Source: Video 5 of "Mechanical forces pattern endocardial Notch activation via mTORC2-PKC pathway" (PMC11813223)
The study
The authors transiently block the heartbeat of E9.5 mouse embryos, mainly by giving the pregnant mother the antiarrhythmic drug dofetilide, and test what blood flow does in the endocardium, the inner lining of the heart.

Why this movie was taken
It is the normal comparison for a movie of a dofetilide-treated embryo. An E9.5 embryo is imaged in utero, in a sedated mother, by high-frequency ultrasound. Grey is the tissue echo; colour, shown only inside the yellow box, is Doppler velocity (red-yellow positive, blue-cyan negative, scale ±36.1 mm/s). The depth scale at right is in mm. The counter runs 1 to 42 and the player reads 1/8X; no elapsed time is printed. The green trace and BPM reading are not explained; they are probably the mother's, whose heart rate was kept at 400-500 bpm. Unsure: the screen label "Tnnt 2 680" suggests a litter from the Tnnt2 cross, which another movie covers; the caption says only a normal embryo.

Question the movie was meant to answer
Where in the box is Doppler signal seen, and does it change over time?

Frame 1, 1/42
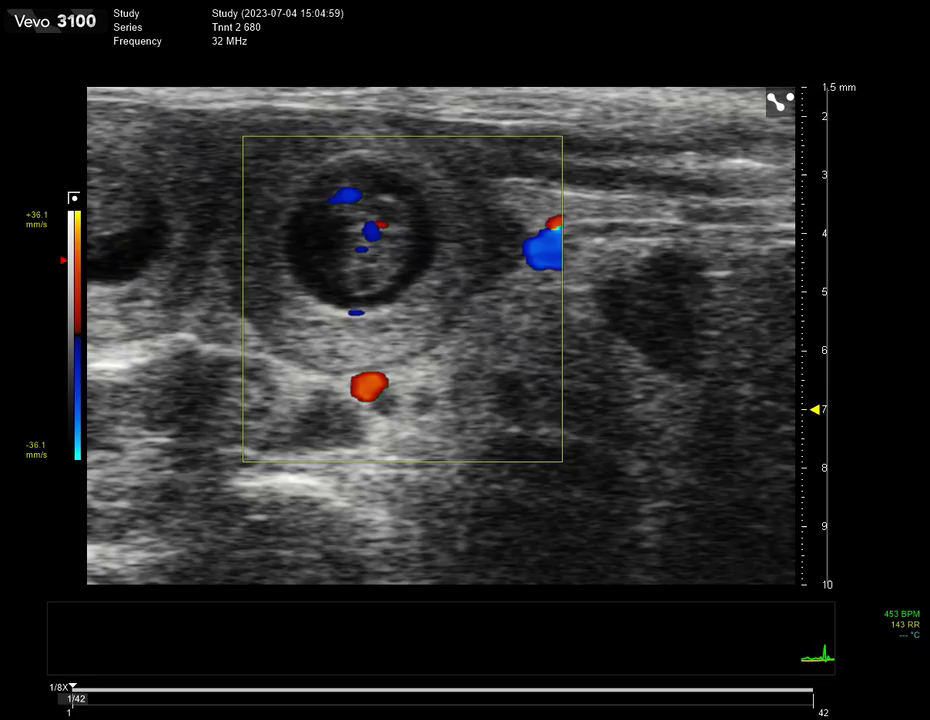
An E9.5 mouse embryo lies in its fluid-filled conceptus inside the mother's uterus, so two circulations share this view. The embryo's looped tubular heart contracts rhythmically, driving primitive red cells through its chambers and out to body, yolk sac and developing placental vessels. That flow shears the endocardium, while the contracting myocardium also strains it. The study stops the beat with dofetilide to ask what the endocardium loses without flow; this untreated embryo supplies the normal reference.

The embryo appears as echogenic tissue within a dark, echo-poor ring of fluid about 2.5 mm across, surrounded by brighter tissue, probably decidua and uterine wall. Blood is already moving inside the conceptus: small negative Doppler patches lie near its upper margin and within the embryo, where one abuts a smaller positive patch. Opposed velocities side by side would fit inflow and outflow in a looped heart, but chambers are not resolved, so the cardiac assignment is tentative. Stronger signals outside, one deep to the conceptus and one cut by the box edge, are probably maternal vessels; a tiny patch just below the conceptus is of uncertain origin. One frame shows motion along the beam, not yet a heartbeat; rhythmic return of the inner signals would support one.

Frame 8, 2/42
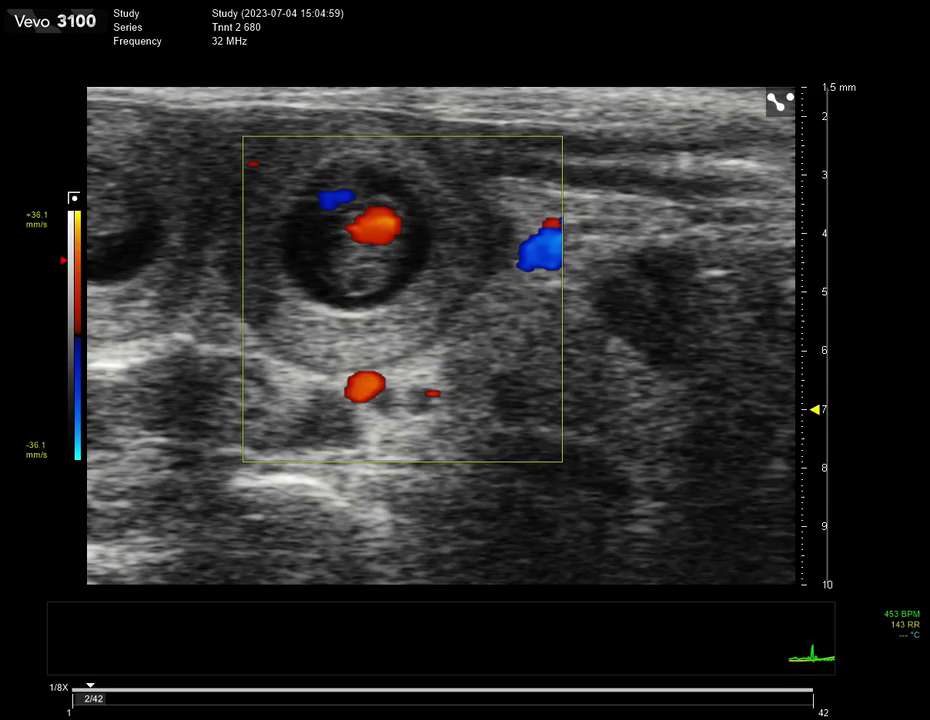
The embryo's heart has probably moved to a different phase of its beat, with blood now driven along the beam in the opposite direction. The small, slow negative and positive patches within the embryo have given way to one positive patch nearly 1 mm wide, with faster flow in its interior. A contracting myocardium pushing blood through one limb of the looped heart would do this, and the endocardium there would feel a surge of shear; filling is equally possible, because no chamber or valve-forming cushion is resolved. Wall motion may add to the signal.

The presumed maternal vessels, deep to the conceptus and at the box edge, keep their direction and nearly their size, so the embryo's own pump is the likelier cause of the inner change. The negative flow at the upper conceptus margin also persists, perhaps in a separate vessel. The speck below the conceptus has gone and others have appeared elsewhere, so these are probably noise. One reversal does not yet establish a rhythm.

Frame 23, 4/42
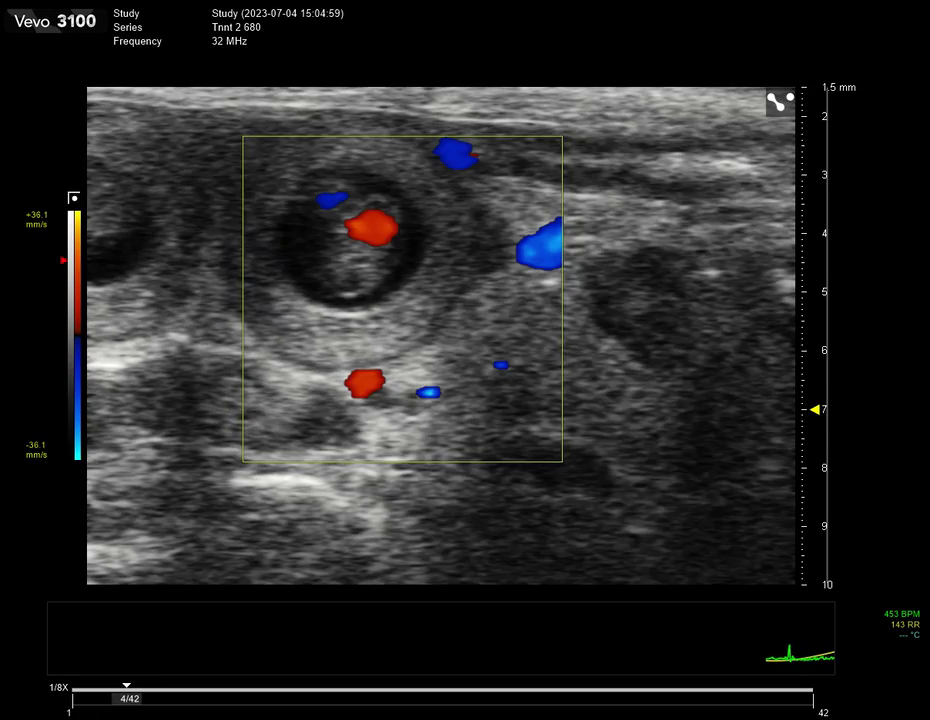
The embryo's blood is still in the phase that began by the previous note, but the surge is now waning. The positive patch keeps its direction and place within the embryo, broadens briefly as its core speeds up, then shrinks back to slower flow. A rise and fall fits one pulse from the embryonic heart, with wall shear in that channel probably easing as the pulse declines. The presumed maternal vessel deep to the conceptus also slows, so a shared cause, such as a small change in beam angle, cannot be excluded.

The negative flow at the upper conceptus margin persists, only slightly smaller, so it does not follow the inner pulse closely. A new negative patch grows in tissue superficial to the conceptus; maternal wall motion, perhaps breathing, or a maternal vessel could cause it. I earlier called the specks noise, but the one beside the deep vessel recurs in place with reversed sign, so it may be a small vessel.

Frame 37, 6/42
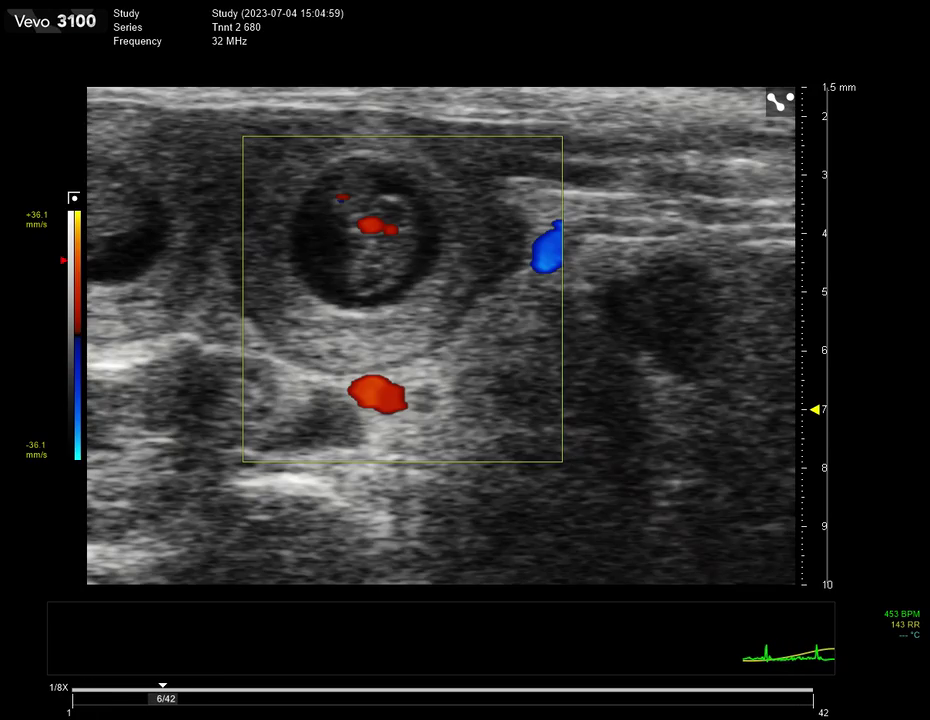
The embryonic heart's positive flow weakens without reversing: inside the embryo it breaks down into two small, slow, joined patches, so shear on the endocardium there is probably falling. An ebb between pulses would do this. However, the whole conceptus slides about 0.2 mm across the beam between counts 5 and 6, probably with maternal breathing, so the plane may have left the faster flow. It hardly moves along the beam, so the slide itself should add little Doppler signal.

The presumed maternal vessel deep to the conceptus doubles in area at 5 and stays large, with a slower second lobe. This follows a new spike on the probable maternal trace, but the flow hardly quickens, so a bend or neighbouring vessel entering the plane is as likely as a maternal pulse. If spikes recur about every 131 ms, as the BPM reading suggests, each count lasts roughly 30 ms and the inner pulse spans well over 100 ms, plausible within one slower embryonic beat.

The negative flow at the upper conceptus margin also fades, leaving a tiny mixed-sign speck. The superficial patch vanishes with the slide, favouring tissue motion over a steady vessel.

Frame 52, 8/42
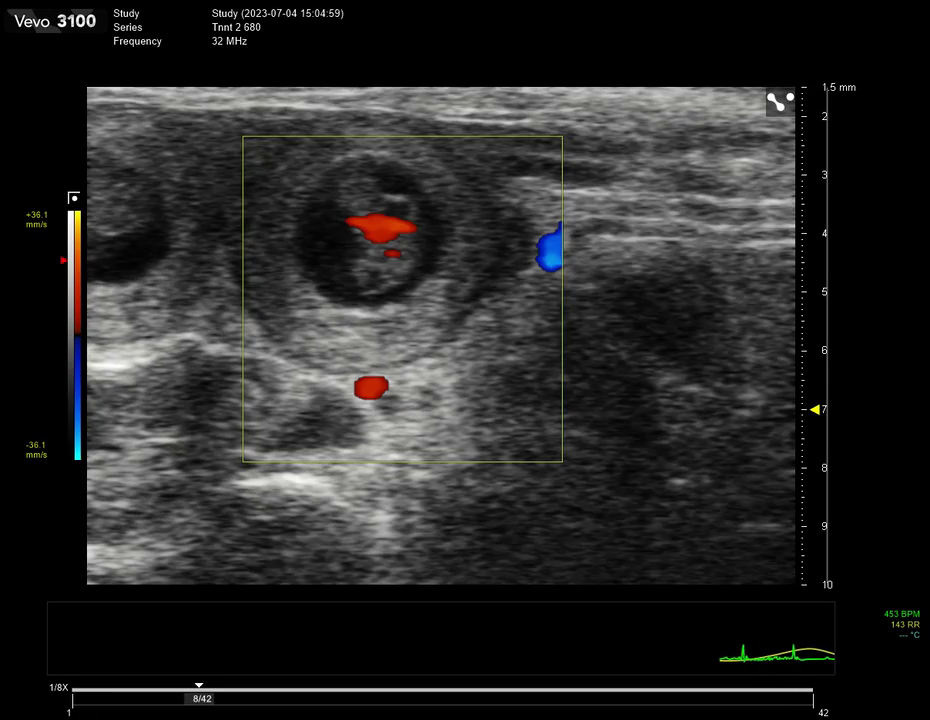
The embryo's blood surges again in the same direction, so flow dipped and recovered without reversing. The two small patches rejoin into one positive stream about 1.2 mm wide, faster inside, which holds its size while a small slow patch appears deeper in the embryo. Endocardial shear along that channel is probably rising again. The surges peak only about 150 ms apart, short for a full beat at this age: cultured E9.25 hearts beat about 1.5-2 times per second (PMC7403774). Two phases of one beat, such as atrial then ventricular emptying, are a reasonable guess. However, the dip came with the conceptus's largest sideways slide and the recovery as the trace's slow wave, probably maternal breathing, turned down, so flow could simply have re-entered the imaging plane.

The deep vessel returns to its smaller, single-lobed outline. The last maternal spike is about 105 ms back, which fits decay of a maternal pulse, but the end of the slide explains the lost lobe as well, so its opposite course is weak evidence for separate pumps. Flow at the upper conceptus margin is now undetectable.

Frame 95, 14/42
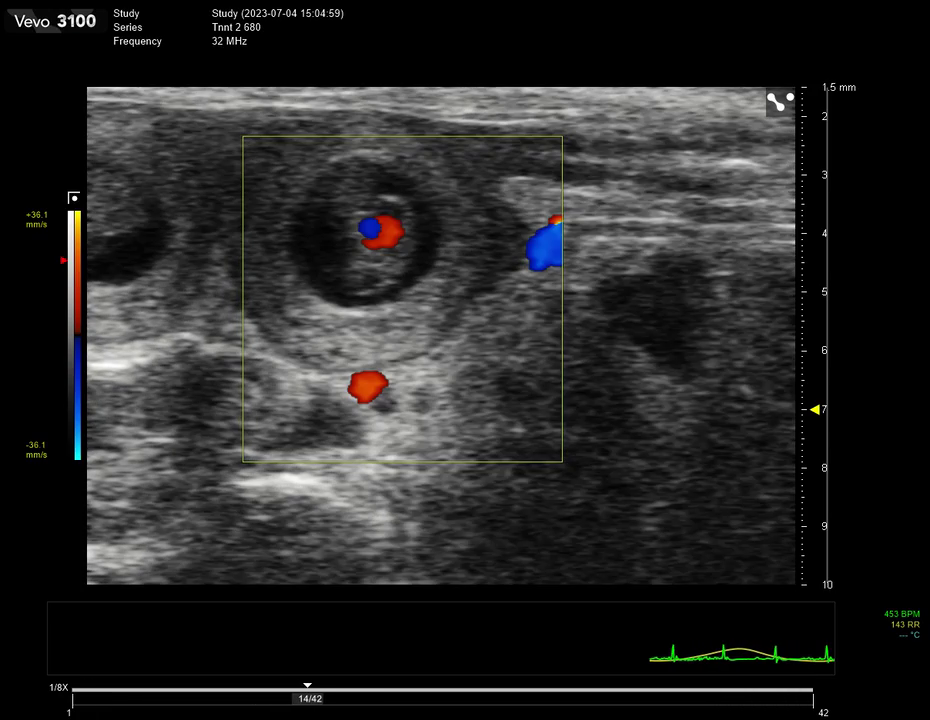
The embryo's blood slows, becomes undetectable, then moves again, probably as the heart passes through a quiet phase and begins a new beat. The positive stream shrinks steadily without reversing and is absent from count 11 to 13, about 90 ms. The conceptus stays almost still while flow disappears, so this loss is unlikely to be plane movement. Endocardial shear in this channel is probably at its lowest then, although flow too slow or too perpendicular to the beam would also go undetected. By 14, positive flow is back with a smaller negative patch against it, fitting opposed streams in a looped heart or swirling flow within one chamber.

This pairing resembles count 1. At about 30 ms per count the interval is near 390 ms, or roughly 150 beats per minute, somewhat faster than E9.5 embryos in culture (about 110-125; PMC3229565). One recurrence is not yet a rhythm, and flow returns as the conceptus begins to slide again after the probable maternal breath, so plane movement may contribute to the return.

The presumed maternal vessels keep flowing throughout, the deep one quickening again after new spikes, which supports separate pumps.

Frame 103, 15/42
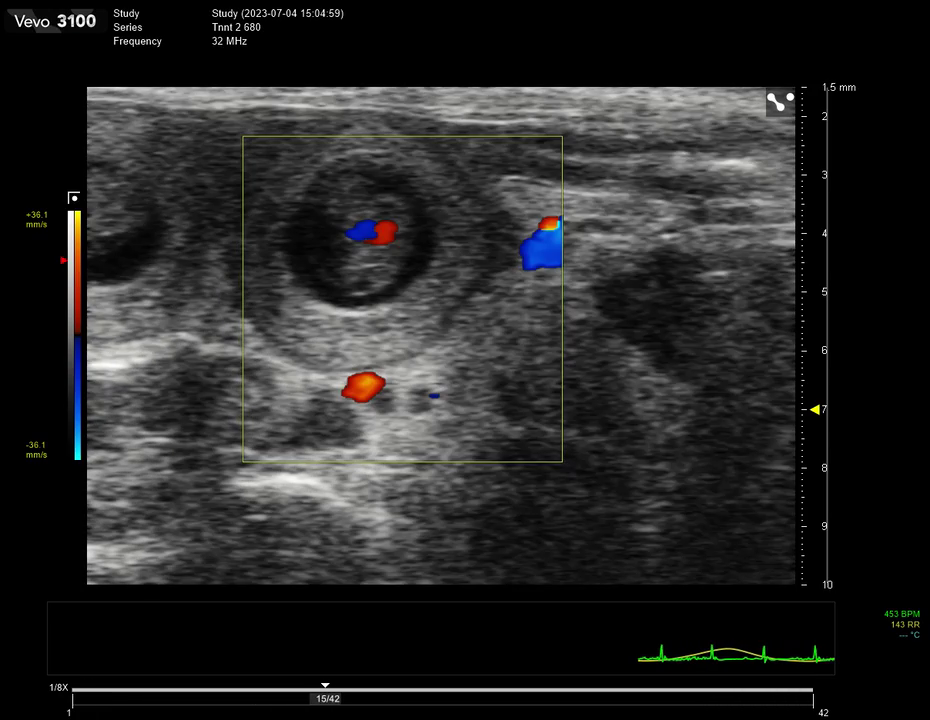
The embryo's blood now moves in two opposed streams of nearly equal size: over one count, about 30 ms, the negative patch widens to roughly 0.5 mm while its positive neighbour shrinks. Filling and emptying limbs of a looped heart could trade dominance like this, as could blood turning within one chamber. Both streams are slow and meet without the fastest velocities at their border, so this looks like true opposed flow rather than Doppler wrap-around. Endocardium along the two streams would feel shear in opposite directions, though a slight shift of the conceptus could also change the proportions.

My 390 ms estimate predicted a return to the single broad positive stream of count 2, so it is weakened; count 15 resembles count 1 better, making about 425 ms possible.

The presumed maternal vessels speed up about 50 ms after a spike, fitting a maternal pulse. At the box edge, extreme positive now touches extreme negative, so that flow probably exceeds the velocity scale and wraps.

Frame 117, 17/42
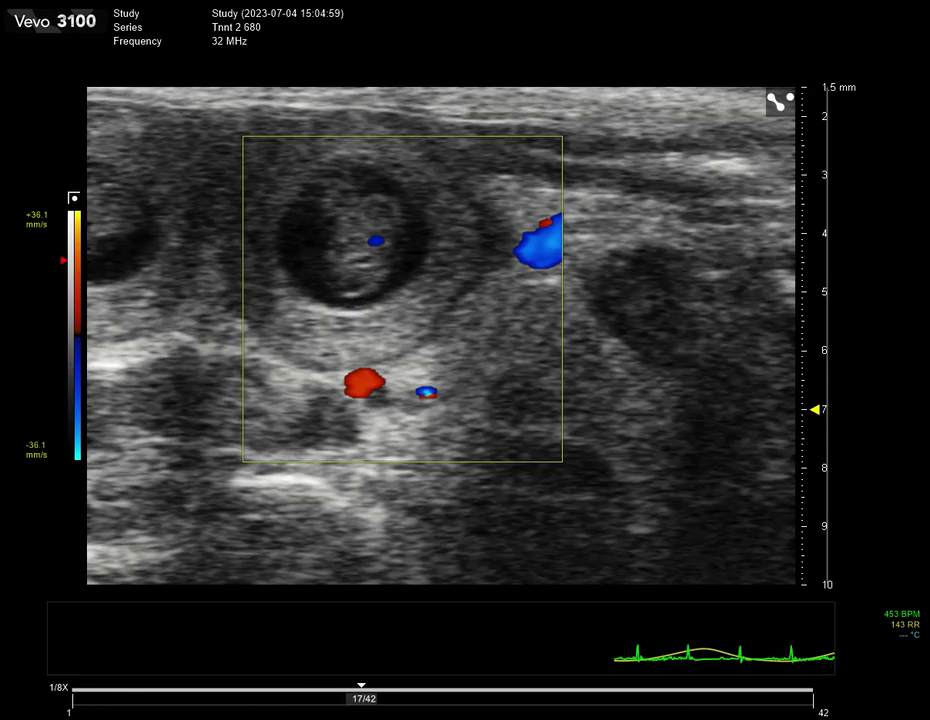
Blood flow in the embryo drops below detection within one count, about 30 ms, and by 17 only a small, slow negative patch is back. The heart may be between contraction and filling, with low endocardial shear, but the conceptus is sliding across the beam and the overlying tissue changes as the probable maternal breathing wave rises again. Inner signal also broke up near the previous breath, so the plane may have slid off the beating chamber.

A 425 ms beat predicted a broad positive stream at 16. Its absence means neither of my period estimates is secure; an irregular rhythm need not be invoked while breathing moves the embryo.

The presumed maternal vessels persist. The deep one loses its fast core about 115 ms after the last spike, fitting late decay of a maternal pulse. The box-edge vessel instead widens to the size it had near count 4, about one breath earlier, while its wrapped part shrinks, so breathing probably changes how much of it is sampled. The small signal beside the deep vessel flips sign again and strengthens, favouring a real vessel, though wrap-around or tissue motion could explain the flips.

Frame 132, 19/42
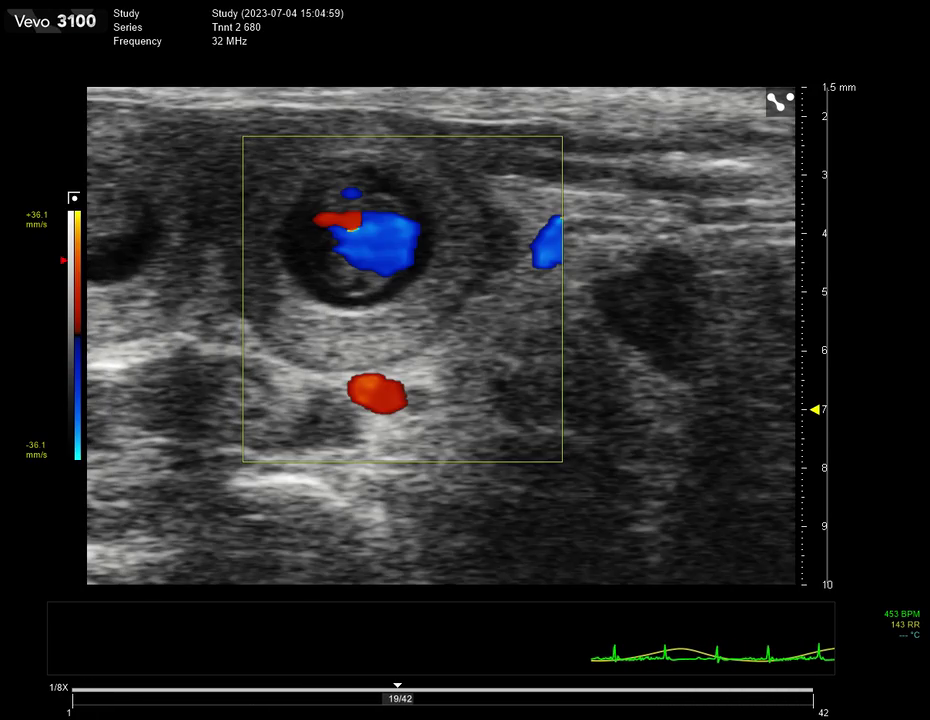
The embryo's blood, if this signal is mainly flow, now surges in the direction opposite to the earlier broad stream. The small, slow negative patch grows only slightly by 18, then within one count becomes about 1.5 mm wide, with a positive strip along its superficial side. The heart contracting or refilling could drive this, raising endocardial shear; in cultured E9.25 ventricles, blood normally moves both forward and backward within a beat (PMC7403774). Extreme velocities line part of the border between the two signs, unlike at 15, so some of the positive strip may be fast negative flow that wraps.

As the probable maternal breath rises, the conceptus slides about 0.1 mm across the beam but hardly along it, so bulk motion cannot supply such velocities, although it may bring another channel into the plane. The patch also spreads into the embryo's fluid surround, so moving membranes may add signal. Negative flow also returns near the upper conceptus margin.

The deep maternal vessel doubles in area about 40 ms after a new spike, but it takes the two-lobed shape seen near 5-6, one breath earlier, so breathing probably contributes. The box-edge vessel shrinks and loses its wrapped part, while the small neighbour disappears, probably through plane movement.

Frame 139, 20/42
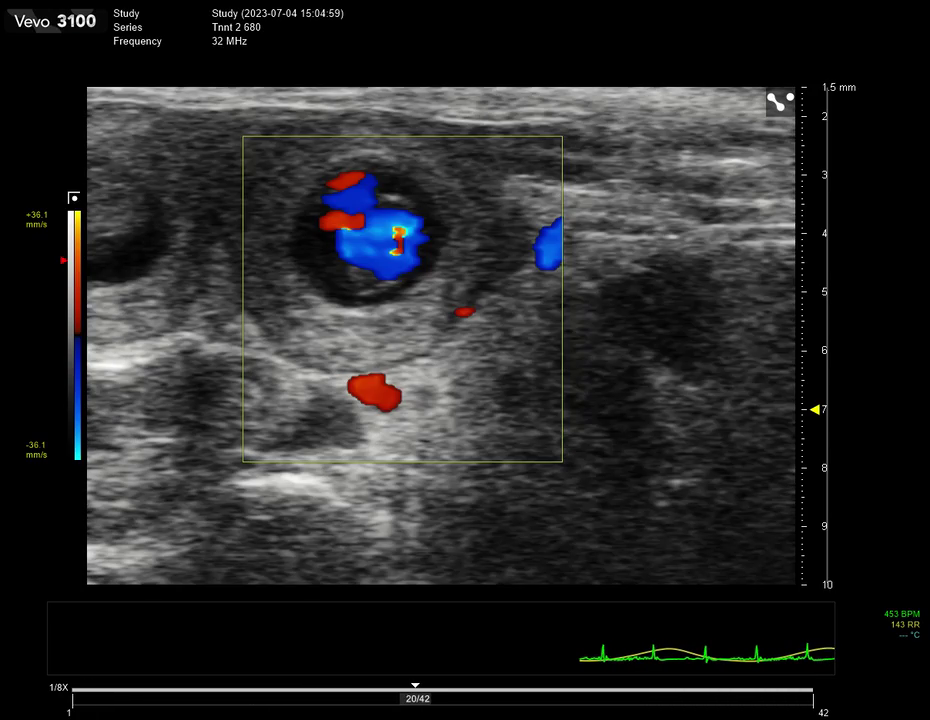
The embryo's blood probably accelerates further in the negative direction, as a jet inside the heart or a large vessel. The negative patch stays about 1.5 mm wide but gains faster areas and a narrow positive core, with extreme velocities at both its ends. That core is probably negative flow beyond 36 mm/s that wraps, although its middle lacks the extreme-velocity edge that wrapping should give. The conceptus still slides across the beam but hardly along it, so bulk motion would give slow, even signal rather than this fast core; a heart-driven surge is the better reading. Endocardium beside such a jet would experience high shear.

Negative flow at the upper conceptus margin enlarges until it meets the inner patch, with a positive strip above it. This could be a connected embryonic vessel or moving membranes.

The deep maternal vessel keeps its two-lobed shape but shrinks slightly about 75 ms after its spike, while embryonic flow strengthens. Both the maternal pulse and the breath could set this size, so it is weak evidence for separate pumps.

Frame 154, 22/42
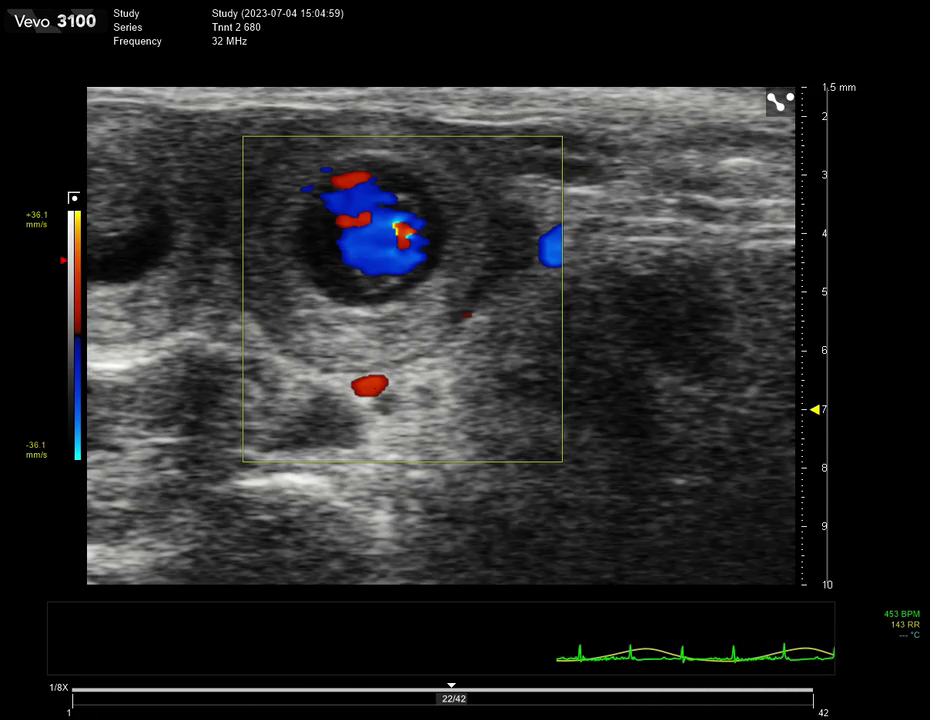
The embryo's blood probably remains in the same driven phase, now past its peak: negative flow has lasted about 90 ms since 19, the length of a contraction or filling phase rather than a flicker. The inner patch keeps its width but loses much of its faster area, so endocardial shear may be easing. Its positive core persists, with extreme velocities now only around its upper part. Wrapped fast flow fits there, while the lower part could be a small counter-flow or eddy.

The probable breathing wave has crested and begins to fall, and the conceptus's slide has almost stopped, yet the inner signal stays broad and does not change sign, which weakens bulk motion as its main cause. Negative flow at the upper conceptus margin broadens against the inner patch, but new specks outside it suggest that membrane or wall motion contributes.

The deep maternal vessel loses its second lobe as the slide ends, then reaches its smallest size about 130 ms after its spike, just as the next one appears. The lost lobe fits the plane returning; the small size fits late maternal diastole.

